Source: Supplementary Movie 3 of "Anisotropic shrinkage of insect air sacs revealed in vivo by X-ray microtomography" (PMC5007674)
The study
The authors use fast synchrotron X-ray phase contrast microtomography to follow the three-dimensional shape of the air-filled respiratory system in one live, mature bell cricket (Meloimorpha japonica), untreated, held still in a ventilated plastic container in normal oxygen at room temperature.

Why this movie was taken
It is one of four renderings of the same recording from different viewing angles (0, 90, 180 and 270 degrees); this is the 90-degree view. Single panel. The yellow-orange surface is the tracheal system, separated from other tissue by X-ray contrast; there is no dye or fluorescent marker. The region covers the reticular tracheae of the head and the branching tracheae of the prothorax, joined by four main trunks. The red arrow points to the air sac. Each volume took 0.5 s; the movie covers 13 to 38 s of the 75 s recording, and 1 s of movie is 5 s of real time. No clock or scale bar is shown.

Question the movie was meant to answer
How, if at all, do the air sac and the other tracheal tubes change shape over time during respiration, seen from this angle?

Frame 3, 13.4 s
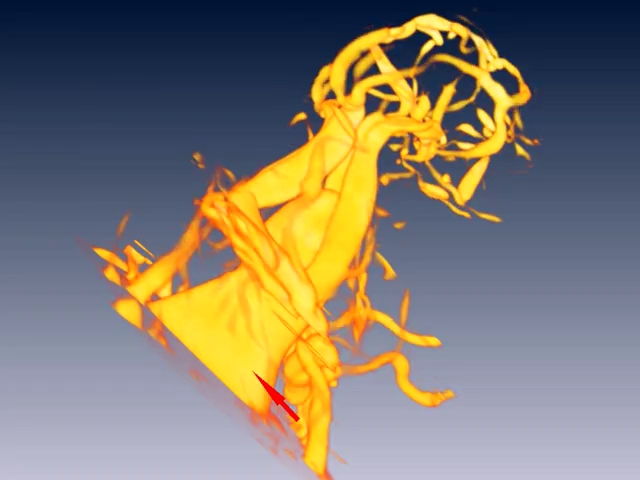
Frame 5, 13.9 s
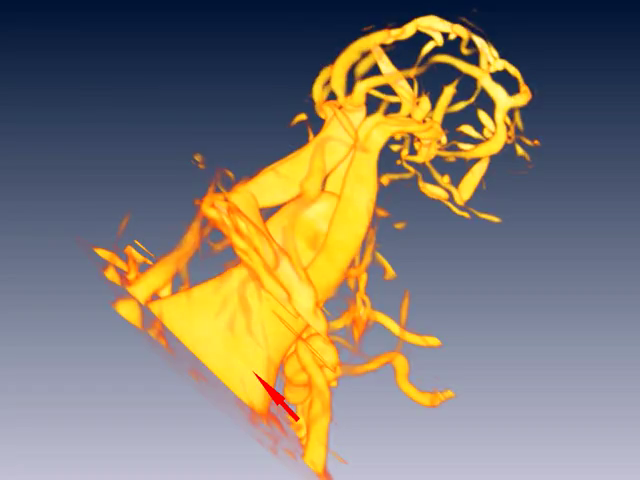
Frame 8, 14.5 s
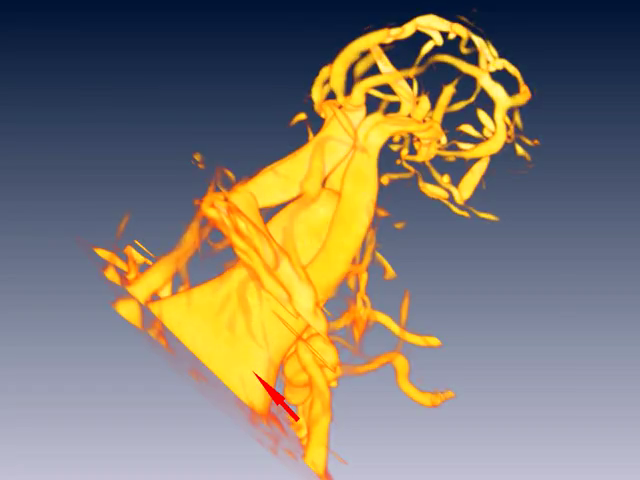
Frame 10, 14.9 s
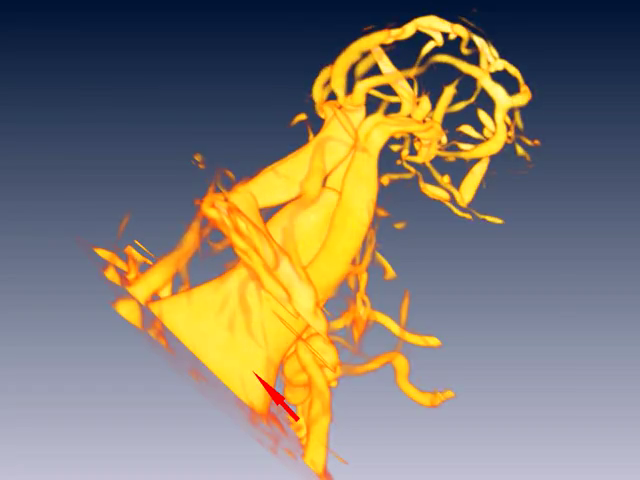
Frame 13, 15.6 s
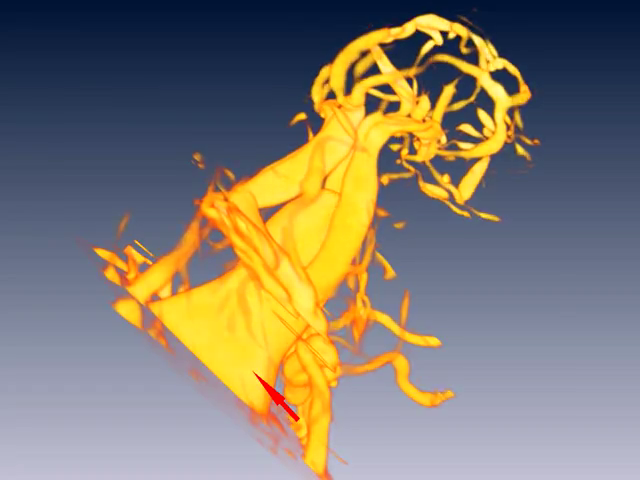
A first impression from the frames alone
One continuous air sac shows two movements with different forms and repeat intervals. In the frames the front lobe dents briefly near 13.9, 25.2-26.0 and 36.1-36.7 s, about 11 s apart. The rear waist narrows from about 17, 26 and 34 s, roughly every 8.5 s, and holds for seconds. The pulses fall in different phases of the waist cycle: waist wide, at the start of narrowing, and at the end of narrowing. A single pressure stroke acting on one bag would be expected to keep the phase fixed. Inference: either there are two separate loads, or one of the movements is not respiratory. Only three events of each kind occur here, so the periods are approximate.

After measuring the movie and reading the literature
Cricket air sac moves to two rhythms
In one live cricket a single air sac is squeezed smoothly at its waist about every 8.6 seconds and dented briefly further forward about every 12 seconds, with no fixed timing detected between the two; the paper already plots both rhythms, and their cause is untested.

What cannot be tested comes first: no muscle, gut, pressure or spiracle signal was recorded, and all movies show one cricket. The cause of both movements is therefore untested.

The first reader's description holds. A continuous prothoracic air sac shows brief dents in its front lobe and slow narrowing at a waist behind. In the 50 distinct volumes here, 3 of 3 dents appear (13.8, 24.6-25.6, 35.1-36.1 s), at two to four times resting deviation. The waist edge narrows three times, from about 16.3, 24.5 and 33.7 s.

The slice movies give the full 75 s. The waist (slice 110) passes eight troughs at 7.5-9.5 s intervals; slice 180 shows seven short dips at 10.5-14 s intervals. All seven dips, 2.4-4.9 %, exceed six quiet samples of at most 0.5 %. The seven are scattered through the waist cycle (R = 0.11, p = 0.89; harmonics also negative). Seven events give little power, so this is absence of detected locking, not proof of independence.

I favour two drives, at about 70 %. At 7 of 7 pulses a trunk beside the front lobe jerks 2.4-3.6 px in a similar direction; three other large trunks there move less, though a smaller tube and the trunks at slice 180 also move. The waist squeeze is one-sided.

Coupling between sections is only partly supported. Slice 180 moves opposite to slice 110 between pulses (r = -0.79), strongly in 4 of 6 gaps; slice 290 does not do so reliably. The waist gains area in the pulse step in 7 of 7, but that step was chosen afterwards, and over three steps only one of six pulses clearly exceeds background. Two pulses accompany the fastest waist openings, yet one accompanies the slowest. Air passing between sections is inference.

A gut drive at the waist is possible. A beetle study that I opened suggests gut movement may compress thoracic tracheae, and locust foregut ganglia can run slow rhythms. My own measure of the neighbouring grey tissue was confounded.

The finding is already in the source paper. Its text and Fig. 3b give 8.5, 11.8 and 22.5 s periods for three sections on one time axis, and its legends describe the sinusoidal lower and pulsating upper parts. What remains new is small: a phase test, the opposite area changes, and the possibility that the 22.5 s period is the same pulse train at varying depth (9.6, 0.3, 6.2, 1.3, 5.6, 3.7, 0.5 %).

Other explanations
1. One pressure stroke on one bag, perhaps with a weak or complex lock. For: 7 pulses cannot exclude it, and the waist responds briefly at the pulses. Against: no lock detected at harmonics 1-4; slices 110 and 180 move oppositely. About 15 %.

2. Artefact or whole-body shift. For: a fine sawtooth in the plotted trunk volumes; pulses move several tubes. Against: both movements appear in grey-scale slices as well as renderings; tubes move unequally; dips are about 5 or more times quiet variation. About 5 %.

3. Two drives, both respiratory (about 35 % of the total). For: the paper takes the 8.7 s volume cycle as breathing; separate neck and prothoracic pumping in orthopterans is known to me from memory only, not opened. Against: gas exchange was not measured.

4. Two drives, at least one not respiratory, such as foregut peristalsis at the waist or a neck twitch or swallow (about 35 % of the total). For: one-sided waist movement beside a grey tissue wedge, with nearby small tubes moving too. Against: the tissue is unidentified; my grey-area correlation (-0.95) is confounded by the blurred sac edge; lags around slice 110 are small (-0.25 to 0.75 s), so a travelling wave was not shown by me.

The remaining 10 % is left for causes not listed.

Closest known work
PMC5007674 (source, nearest; opened): same recording, same two waveforms and periods. Left as new: only a phase test on 7 pulses, the opposite area change in 4 of 6 gaps, and the note on varying pulse depth at the front.

PMC6465363 (Pendar 2019; opened): beetle; pressure pulses can occur in abdomen or thorax separately, abdominal pumping about 0.09 Hz; proposes that oesophagus and crop movement may compress thoracic tracheae. Same idea of regional loads and a gut role; differs in animal and in measuring pressure, with no two rhythms on one sac. It did not itself observe gut movement.

PMC3061581 (Manduca pupa, MR microscopy; passages read): air-sac compression and gut peristalsis in one study; no two rhythms on one sac in the passages read.

PMC3429060 (locust foregut nervous system; passages read): about 0.07 Hz in slowly bursting isolated ganglia, with wide spread; shows only that slow foregut rhythms exist in an orthopteran.

PMC11418177 (hawkmoth flight ventilation; search result only, not opened): thoracic air pump in flight, a different setting.

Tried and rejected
The first waist count in the main movie was noisy because it included crossing tubes, and correlated poorly with slice 110 at zero lag (-0.32); it was replaced by the edge patch.

Pulses resetting the waist rhythm: not supported; crossing intervals show no consistent shift. Pulses opening the waist: not supported as a lasting effect; three-step sums are 3208, -67, 515, 811, 1133 and 205 px against a background s.d. of 651, and the 25 s pulse accompanies the slowest opening.

Grey-tissue area as a gut measure: rejected as confounded. Circumferential delay as the cause of the 2.3 s lag: not supported; the slice of the main-view waist edge was not established.

A strict alternation of deep and shallow front dips: broken by the pulse near 61 s (3.7 %).

Not run: a measurement of movie 2, because the call limit was almost reached.

